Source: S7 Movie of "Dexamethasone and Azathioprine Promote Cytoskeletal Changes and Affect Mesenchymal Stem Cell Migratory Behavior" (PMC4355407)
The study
The authors culture mesenchymal stem cells from human term chorionic membrane with azathioprine (1 µM) or dexamethasone (10 µM), drugs used for inflammatory bowel disease, for 24 h or 7 days, and examine viability, nuclear shape, cell polarity, actin and adhesions, and migration.

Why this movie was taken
It is the 24 h azathioprine condition of the migration assay; other movies show control, vehicle, 7-day azathioprine and dexamethasone cells. After treatment, cells were detached, replated on fibronectin-coated (2 µg/ml) glass-bottomed dishes in medium with 10% serum, with or without drug (not specified for this movie), for 1 h, then filmed. Single panel, phase microscopy, 10x objective, no fluorescence. The coloured dots and lines are overlaid tracks, apparently one per followed cell; the colour code in the movie is not explained. One frame every 10 min for 20 h; the printed clock runs from 01:00 to 21:00 (apparently h:min). No scale bar.

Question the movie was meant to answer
How do cells treated with azathioprine for 24 h move, in speed and in the path each one takes?

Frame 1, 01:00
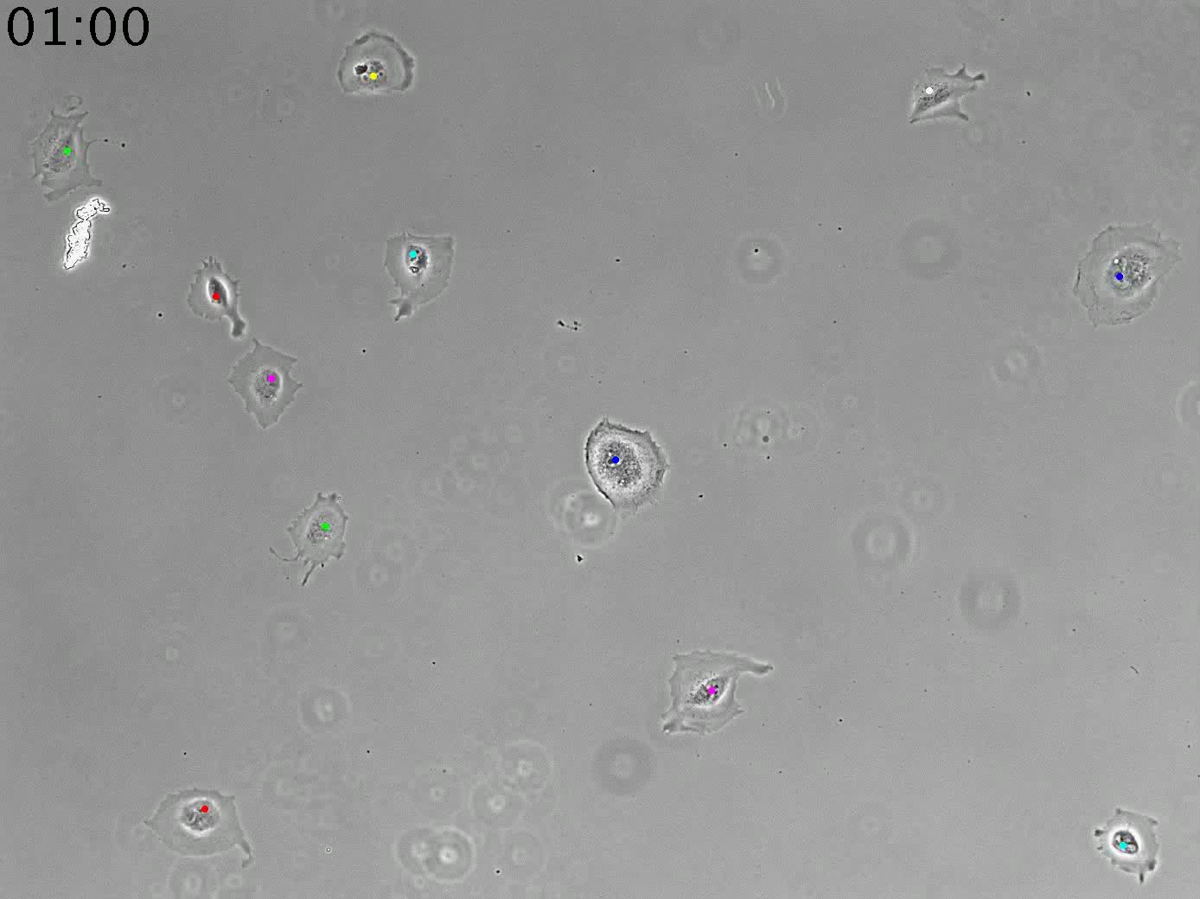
These are mesenchymal stem cells from human chorionic membrane, filmed after 24 h in azathioprine and replating on fibronectin. Such cells normally bind fibronectin through integrins, push out a thin actin-driven lamellipodium, pull on the new adhesions with actomyosin and release the rear. Speed depends on how fast this cycle turns over, while a straight path depends on keeping one front dominant. Azathioprine is a purine antimetabolite; in T cells its thioguanine nucleotides also block activation of Rac1, a GTPase that drives lamellipodia, so an effect on protrusion or polarity is plausible here, but a single frame cannot show it.

About an hour after plating, the twelve tracked cells have already attached and spread, each with a thin, pale lamella around a thicker, granular region holding the nucleus, so adhesion and early spreading clearly work. Polarity is mixed. Several cells are broad with small spikes all around the margin, probably retraction fibres or filopodia, and have no obvious front. Others have a wide sheet opposite a narrow tail, including one whose tail points toward a close neighbour, which suggests a front-rear axis is forming. Most cells are well separated, so early movement should mainly reflect each cell's own steering. The tracks are still single points, so no speed or direction can be read yet.

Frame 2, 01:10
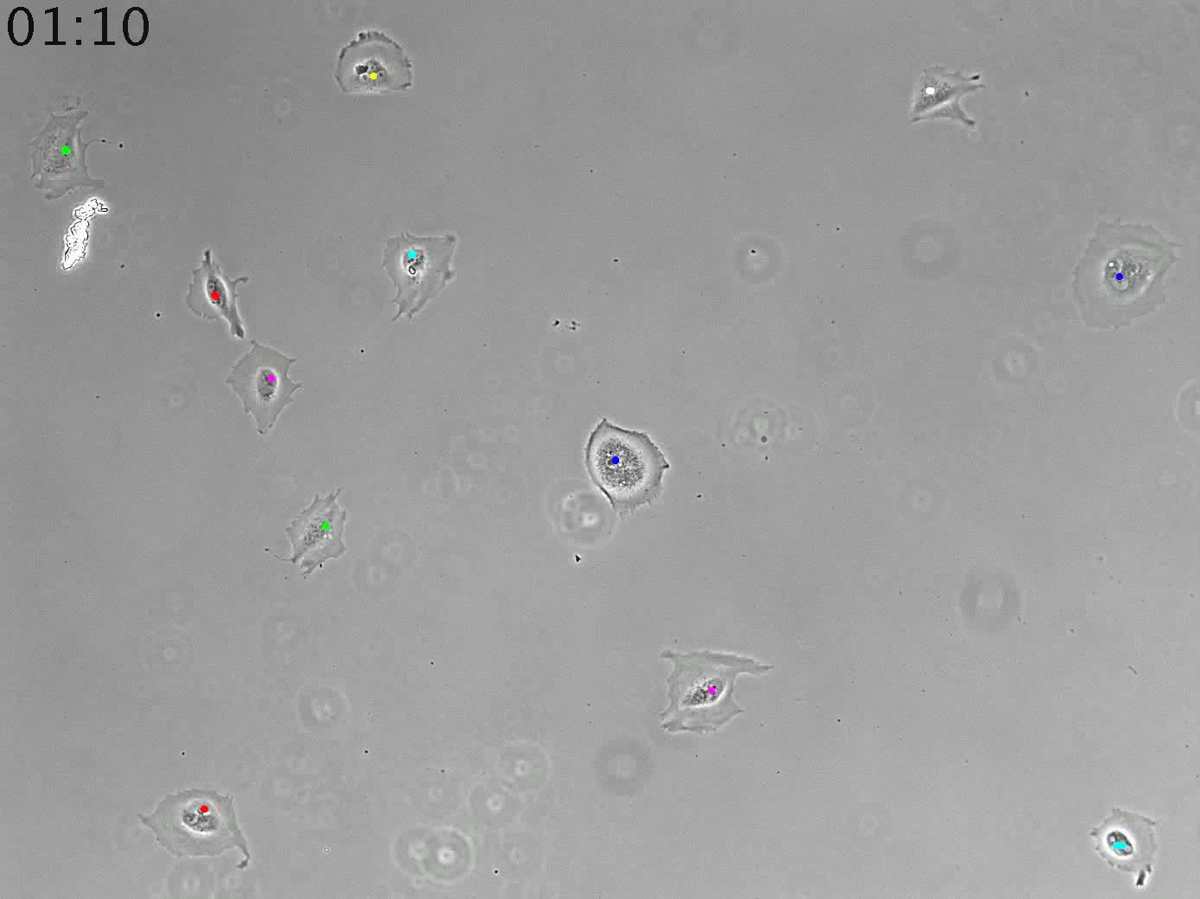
The cells are reshaping their edges without yet moving their bodies: over 10 min the outlines change while the nuclear regions stay almost in place and the tracks remain near-points. Protrusion and retraction are therefore active, but probably not yet coupled to the forward traction and rear release that carry a cell along.

The tailed cell beside its close neighbour changes most. The spiky sheet opposite its tail has narrowed into a thick, pointed process and a second short arm now juts from its side, while the tail still points toward the neighbour. Its lamellipodium has probably given way to actomyosin contraction between a few surviving adhesions. Another tailed cell does the reverse, its dense stub flattening into a thin, tapered lamella. The front-rear axes I inferred earlier from sheets and tails thus look provisional in these two cells. This could be ordinary post-plating spreading; without the control movie, it cannot be assigned to azathioprine.

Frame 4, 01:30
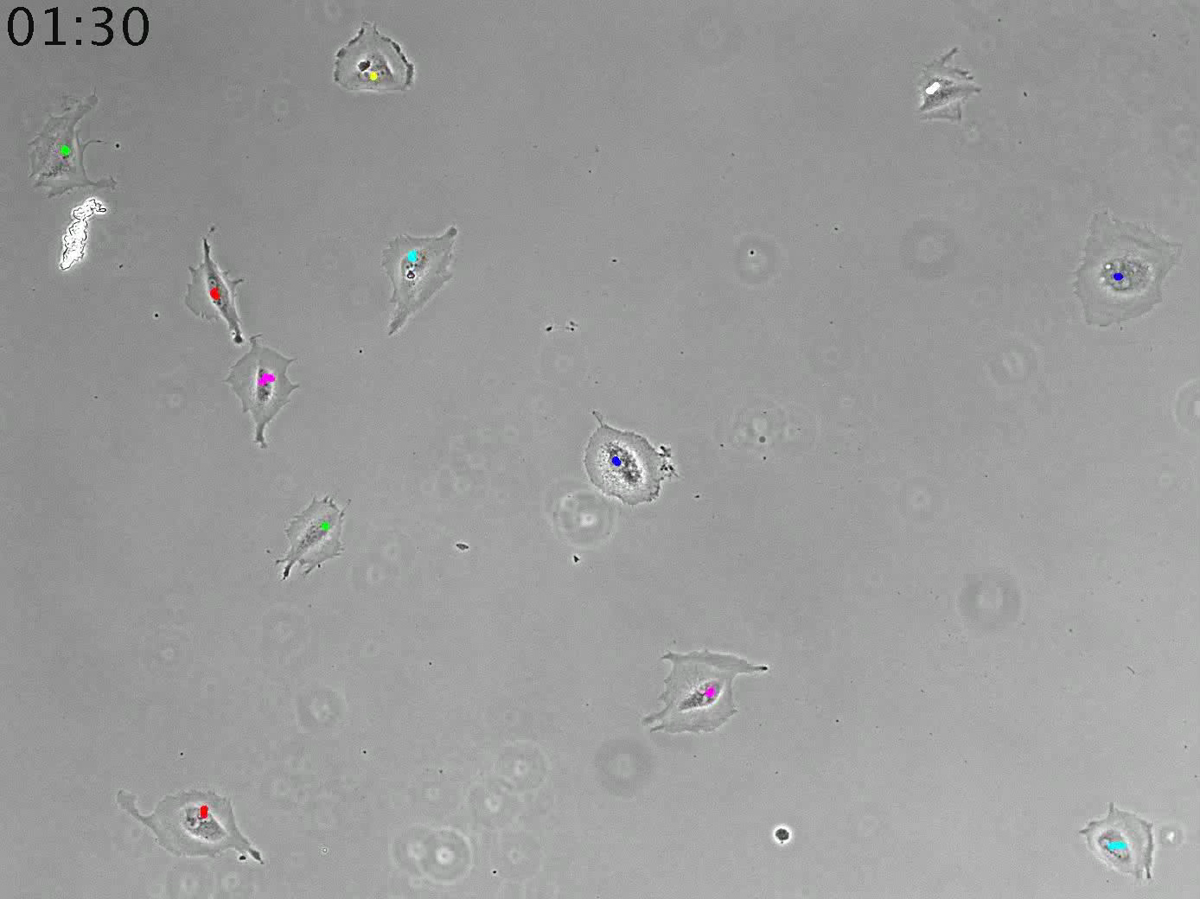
Several cells are elongating by extending two opposed poles while their nuclei stay almost in place, so spreading is becoming bipolar before it becomes travel. The cell at the lower left pushes out a blunt-tipped arm on one side and lengthens its tail on the other. The isolated cell above the centre thickens one corner, probably by ruffling, then draws its opposite end into a taper. With two competing ends pulling on fibronectin, traction probably cancels, which fits tracks that are still points or very short steps.

The central cell behaves differently: dark folds or blebs appear at one corner and multiply over 20 min, while its lower margin draws in. Local membrane activity is therefore high there without a stable lamella.

The pointed process of the tailed cell beside its neighbour has lengthened further, so it is at least partly an advancing protrusion, not just a contracted remnant as I suggested. A drug effect still cannot be separated from normal post-plating behaviour.

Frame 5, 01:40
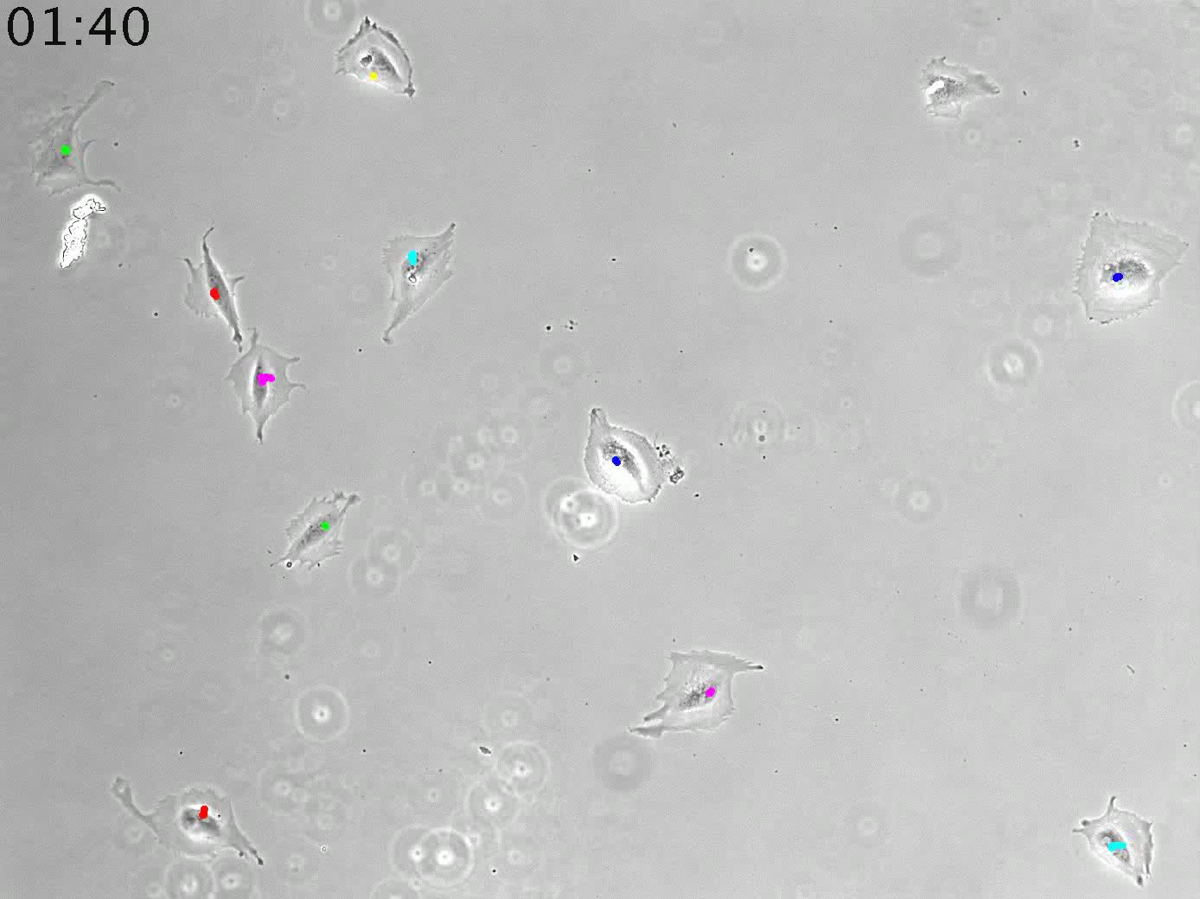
Several cells are now concentrating outgrowth into a few arms, though their nuclei remain almost stationary. The small cell below the close pair narrows as a corner spike broadens into a blunt arm, while the dense stub at its other end thins. The upper-right cell loses an upper spike and extends a tapered process, and the upper-left cell lengthens its upper arm. Actin assembly is probably being confined to selected poles while contractility draws in the margins between them, but no cell yet shows which pole will lead.

In the close pair, the facing tips lengthen and now meet or overlap, so contact may begin to influence their steering.

The central cell begins to protrude at the corner that was folding or blebbing: the dark clumps now sit at the outer edge of a faint sheet emerging there. Ruffles or blebs on a starting lamella therefore fit best, although debris caught on the margin cannot be excluded. Its upper-left corner broadens into a short arm, and the cell remains well spread. A focus shift alters the nuclear contrast, so I draw nothing from that.

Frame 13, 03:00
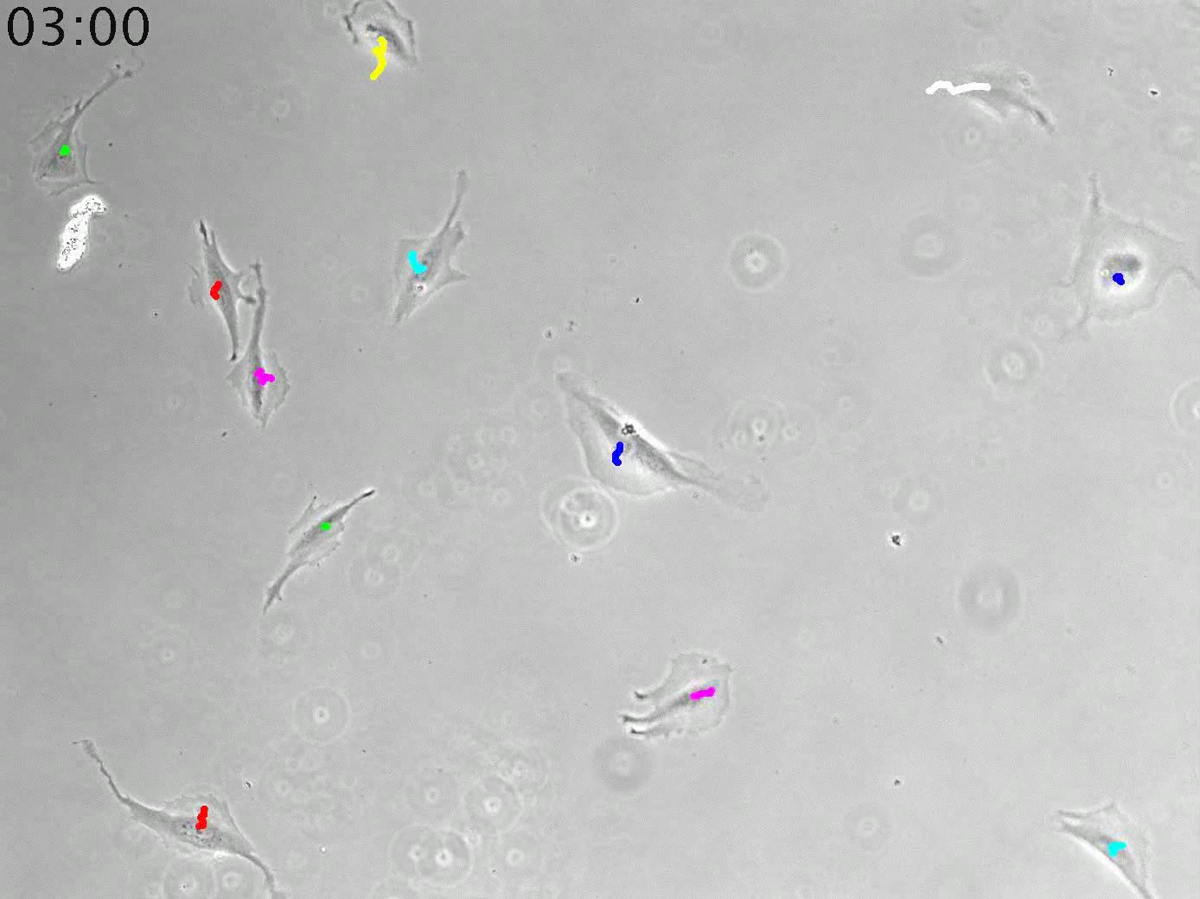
Two cells have now converted spreading into travel. The upper-right cell moves by more than half its earlier length toward the tapered process it extended before, so that pole has won. The top cell makes a shorter advance. Most others stay near their starting points while lengthening: the small cell below the pair loses its side spikes and becomes a spindle, and the lower-left cell stretches at both ends. Opposed adhesions probably still hold them in a tug-of-war.

The central cell turns its folded corner into a thin, broad sheet: by 02:00 the dark clumps there have spread into a ruffled edge, so they were probably folds or blebs of an emerging lamella. The cell elongates both ways. A separate compact granular cluster appears at 02:10 against the margin near the opposite pole, probably debris that landed there, and shifts inward to the nuclear region by about 02:40. It is probably attached and carried by rearward cortical flow.

In the close pair, the lower cell's arm slides alongside its neighbour, which sends out a side arm to meet it. Neither clearly retreats, so contact has not triggered obvious repulsion. Whether azathioprine delays departure requires the control.

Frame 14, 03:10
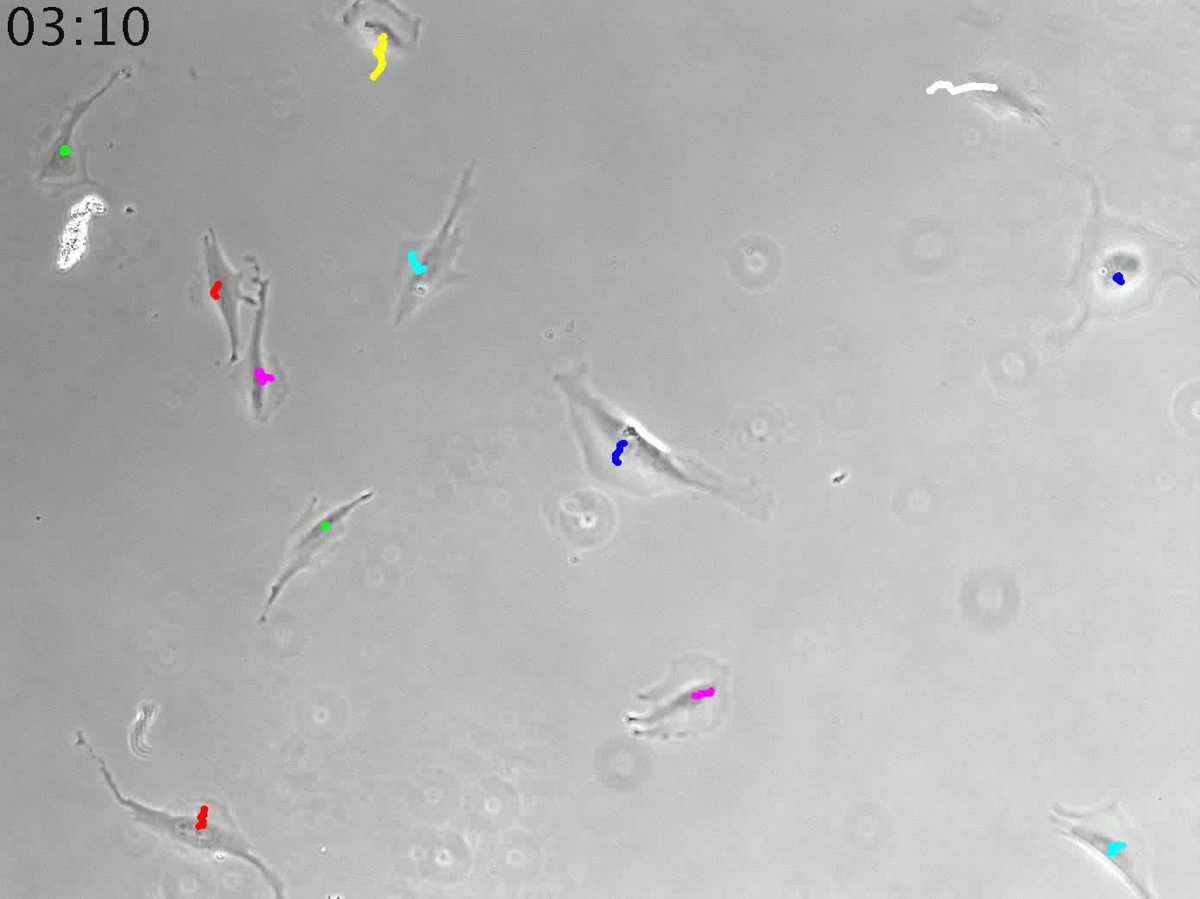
Over these 10 min the cells mainly refine their poles while their bodies barely advance, so the tug-of-war between opposed adhesions persists in most of them. The cell above the centre extends its long arm into a finer taper, and the small cell below the pair lengthens its tail slightly, yet neither track shows clear displacement. The top and upper-right cells add only short steps, so even the two travellers are moving slowly or intermittently at this moment.

The central cell keeps both poles, and its granular cluster stays on the margin beside the nuclear region while loose particles elsewhere shift or disappear. That supports attachment to the cell, although the rearward flow I proposed remains a guess. The bright edge there may be a thicker, contracting margin, but a focus change could contribute.

The close pair remains in contact through the overlapping arms, with no clear separation, so repulsion is still not evident.

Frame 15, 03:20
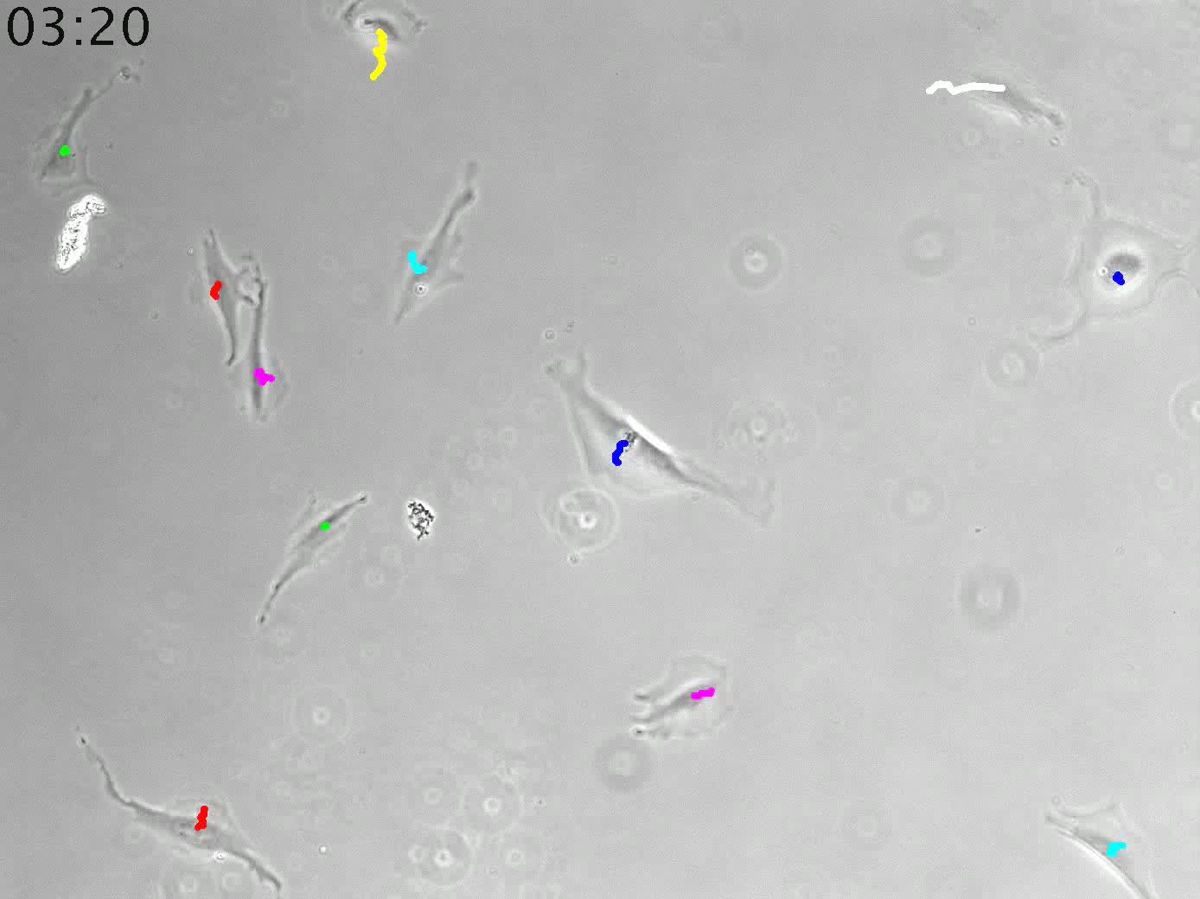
The cells are still remodelling their ends faster than they move their bodies, and only the upper-right cell shows a clear further advance. Its tapered leading tip pushes forward and becomes broader and blunter while its track lengthens slightly in the same direction, which suggests renewed actin-driven protrusion at the pole that already won. The top cell adds at most a very short step.

In the central cell both ends are active: the upper pole splits into two short lobes and the opposite pole flares into a thin fan, yet the nuclear region stays put. Neither pole has become dominant, so traction probably still balances. Its granular cluster now sits slightly inside the margin, consistent with rearward flow of the cell surface, though slight.

The large cell at the right extends its lower arm and bends its upper one without moving its nucleus. The small cell below the pair draws in its upper tip slightly. The pair stays in contact.

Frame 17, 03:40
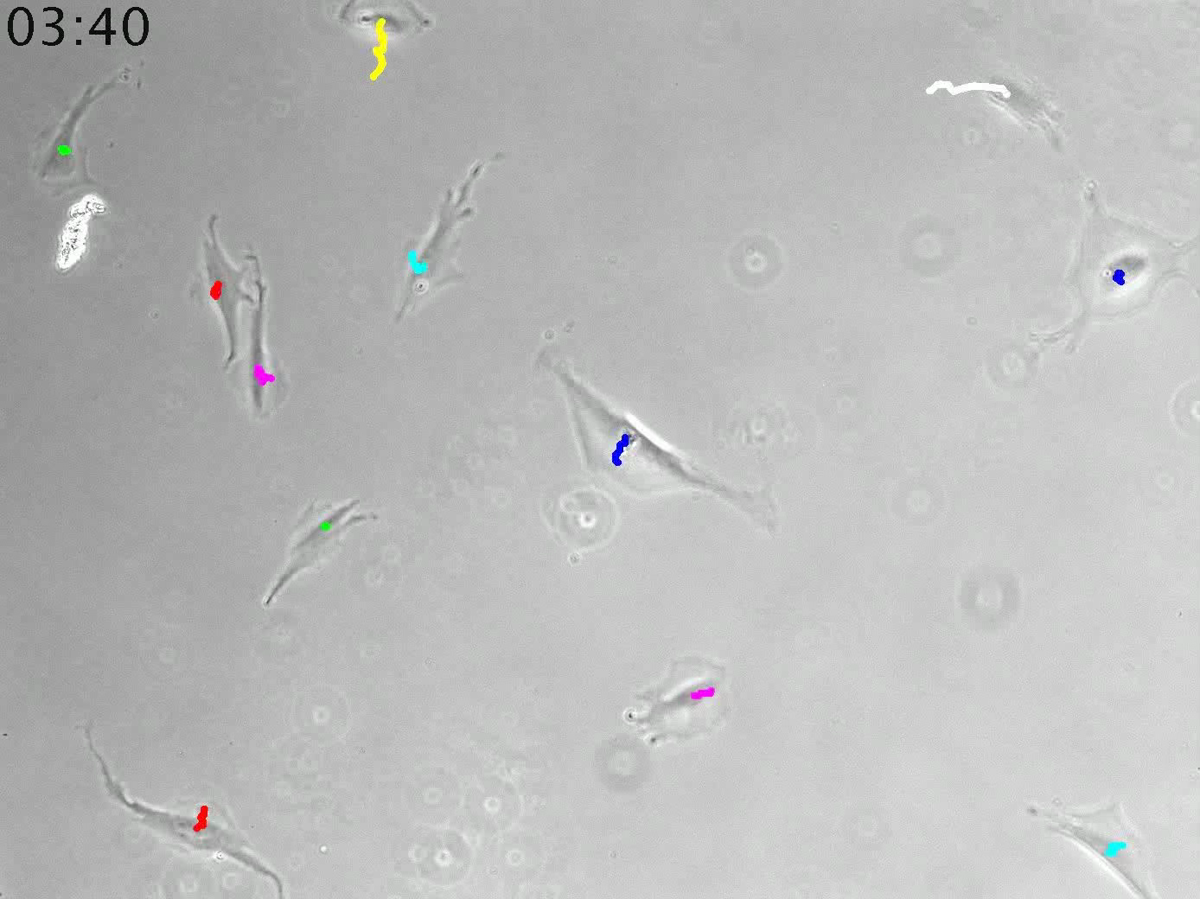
The small cell below the pair is beginning to break its two-ended balance. Its tail draws in steadily over the 20 min, while the opposite pole sprouts a second arm beside the first and becomes forked. Rear adhesions are probably releasing under actomyosin tension as actin assembly spreads to a new site at the other end. The nucleus has not followed, so this is not yet travel.

The central cell makes a related choice within one pole: one of its two short lobes is lost while the other lengthens, and the fan at the far end persists, so that cell remains stretched between two anchors. The cell above the centre lengthens its long arm and roughens it with side spikes, without moving its body.

The two travellers add only short steps. The upper-right cell's leading end frays into several fine points and turns slightly, so its front is still active but less focused. The close pair stays in contact.

